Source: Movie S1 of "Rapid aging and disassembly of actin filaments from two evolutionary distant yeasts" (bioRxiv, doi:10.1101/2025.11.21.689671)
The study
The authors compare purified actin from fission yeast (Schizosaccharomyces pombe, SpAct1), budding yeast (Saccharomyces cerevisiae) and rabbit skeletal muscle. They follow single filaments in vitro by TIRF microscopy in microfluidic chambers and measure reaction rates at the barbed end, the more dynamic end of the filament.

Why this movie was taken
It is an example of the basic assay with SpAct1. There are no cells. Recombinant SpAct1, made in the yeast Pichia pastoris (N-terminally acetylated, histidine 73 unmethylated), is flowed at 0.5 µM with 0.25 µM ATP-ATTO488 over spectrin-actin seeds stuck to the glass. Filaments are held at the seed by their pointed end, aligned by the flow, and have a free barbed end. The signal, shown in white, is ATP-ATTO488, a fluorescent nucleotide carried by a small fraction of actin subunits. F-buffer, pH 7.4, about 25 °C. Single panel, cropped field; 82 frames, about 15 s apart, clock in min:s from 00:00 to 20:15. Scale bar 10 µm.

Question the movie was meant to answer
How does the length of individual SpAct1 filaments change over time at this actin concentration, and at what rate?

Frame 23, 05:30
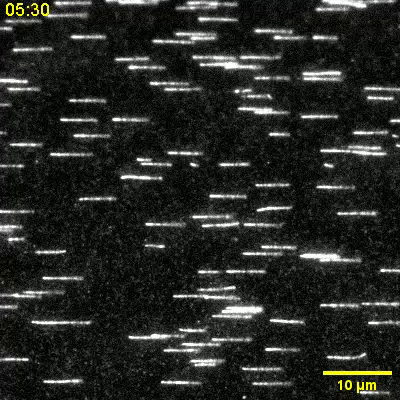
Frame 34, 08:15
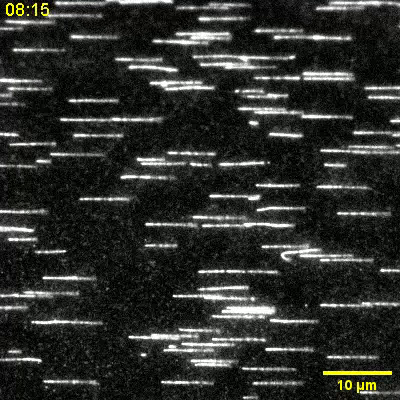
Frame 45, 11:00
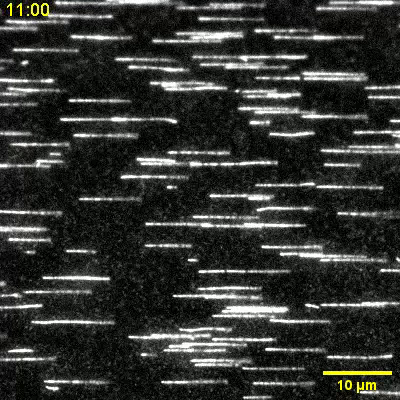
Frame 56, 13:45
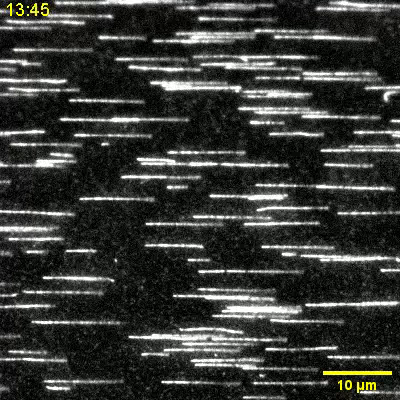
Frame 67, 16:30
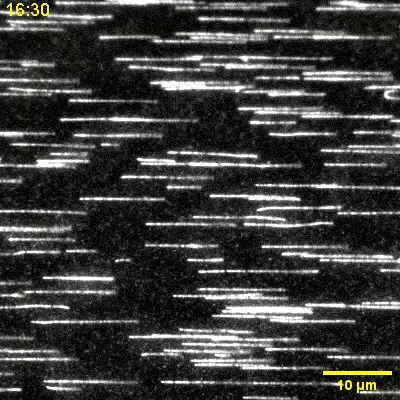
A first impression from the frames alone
Reversed filaments grow against the flow, fold into hairpins and snap, sometimes repeatedly at the same anchor. Seen: a filament of about 6.5 µm leaves its seed near 07:00, its upstream-facing arm lengthens into a hook and is lost by 10:30, a new arm grows from the same point and hooks near 11:45, and by 13:00 only a short piece is left that extends downstream. The edge hook persists for several minutes. Inference: a glass-stuck point near the tip reverses polarity, and growth plus flow then loads a sharp bend until it breaks. Bent-arm growth from about 2 to 3.5 µm between 08:15 and 10:15 is close to the normal rate, so the bend has no obvious effect on subunit addition at the tip. The different hook lifetimes make this an unplanned bending-rupture assay for SpAct1.

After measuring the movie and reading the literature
Flipped actin filament grows upstream, folds and breaks
One pure yeast actin filament left its seed, caught on the glass near its growing tip and flipped round, then kept growing at a normal speed while the flow folded it into a hairpin and parted twice at the same spot; a second filament at the field edge looked alike, and why they parted is untested.

Filaments here are held by their pointed end on a seed, and the barbed end grows downstream. The first reader saw hooks that seemed to do the opposite. They are real: four hook episodes at two anchors. Why they break is not tested, since that needs low light, more hooks and other actins.

Up to frame 28 one filament runs from its seed at x 242 to a tip at 287. In frame 29 it is gone, and one of the same length lies between 278 and 324, mirrored about x 283. A slide downstream would give the same positions, and a speckle-pattern test could not separate the two. Growth does. For three minutes the downstream end does not move (-0.03±0.04 µm/min), while the end facing the flow grows, is pushed round and becomes a hairpin arm lengthening at 0.78±0.08 µm/min. Straight filaments grow at 0.68 µm/min (middle 80%: 0.51-0.85), and the paper gives about 0.70. So in the one arm measured, the growing end is the barbed end and folding has no visible effect.

At frame 43 the arm is lost and the trailing part stays. The stump regrows upstream and hooks again by frame 48. At frame 53 the trailing part is lost, and a short piece remains that grows downstream: the barbed arm itself, which supports the polarity independently. The edge filament also hooks, is cut back, regrows and hooks again; its far end is out of view. The last hook is gone by frame 80, perhaps because the pin let go.

The cause is open. The first bend has a radius near 0.4 µm by two methods and 0.5-0.8 µm by a cruder one, wider than the 0.18 µm at which knotted actin is quoted to break. Four losses in about 11 hook-minutes, against none in about 7 minutes when the same anchors held straight filaments, points to bending but is not significant. In one episode the cut lies about 1.3 µm from the visible bend, which points to the pin. Light damage as a helper or sole cause remains possible. Calling this a rupture assay goes too far.

I found no mention in the paper; its Methods exclude filaments blocked on the surface. Pinning, bending and breaking is known for microtubules, and bending breaks actin under myosin. What is left as new is this flow-made version in one movie. Movie S2 shows none but offers little growth time. It is a sound observation of a familiar nuisance.

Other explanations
1. Slide downstream with unchanged polarity, re-stuck upstream. For: end positions fit a 36 px shift. Against: the downstream end did not grow in 3 min (about 14 px expected) while the upstream arm did. About 4%.
2. A separate filament. Against: it appears at full parent length in the frame the parent disappears. About 2%.
3. Photodamage alone causes the breaks. For: ATTO488 under repeated illumination; no low-light test. Against: every filament has the same light, and 3 of 4 losses leave a piece held at the anchor. The pin position at the edge is itself inferred from the cut and the later hook, so this is partly circular. About 25%.
4. Pin release and not breakage. Cannot be excluded for 1 of 4 (frames 79-80); against it for 3 of 4, where a piece stays.
5. Pinning or drag without bending. Not separable here; the frame 49 break away from the visible bend favours it for that episode.
6. Speckle-pattern polarity test: mirror r 0.42 or less, shift r 0.47 or less, although each pattern repeats with itself at r 0.93-0.96. It supports neither, and the slide score is slightly higher.

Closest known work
Nearest opened: PMC9719553: microtubules pinned at the leading tip bend and break, with pinning far more damaging than curvature alone; it quotes a knotted actin filament breaking at 0.36 µm diameter. Same: pin, bend, break. Differs: microtubules, motor-driven. Left as new: only that flow and growth do this to bare SpAct1, at 2 anchors.
PMC3545444 (opened): myosin buckles and breaks actin; quotes a critical curvature of 5.6 per µm. Differs: motors, tighter bends.
PMC3181223 (opened): original flow assay with muscle actin; fragmentation rare, growth constant; no hairpins in the passages read.
PMC10111394 (opened): review of actin bending; no flow-hairpin rupture in the passages read.
PMC9646526 (abstract only): bending changes F-actin structure.
PMC10816697 (abstract only): branches regrow from the same Arp2/3 site under flow; superficially alike.

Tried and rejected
Speckle mirror test: inconclusive, slightly favouring a slide. Automatic arm length after frame 37 failed where the arm meets a neighbour's seed; replaced by neighbour-subtracted tip tracking. Automatic hook search gave mainly overlaps and noise; only the two known anchors were hairpins on inspection, so unflagged small hooks may be missed. Loss detector missed 2 of 4 known hook losses. Bend radius methods disagree. Lifetime against curvature: not testable with 4 episodes.

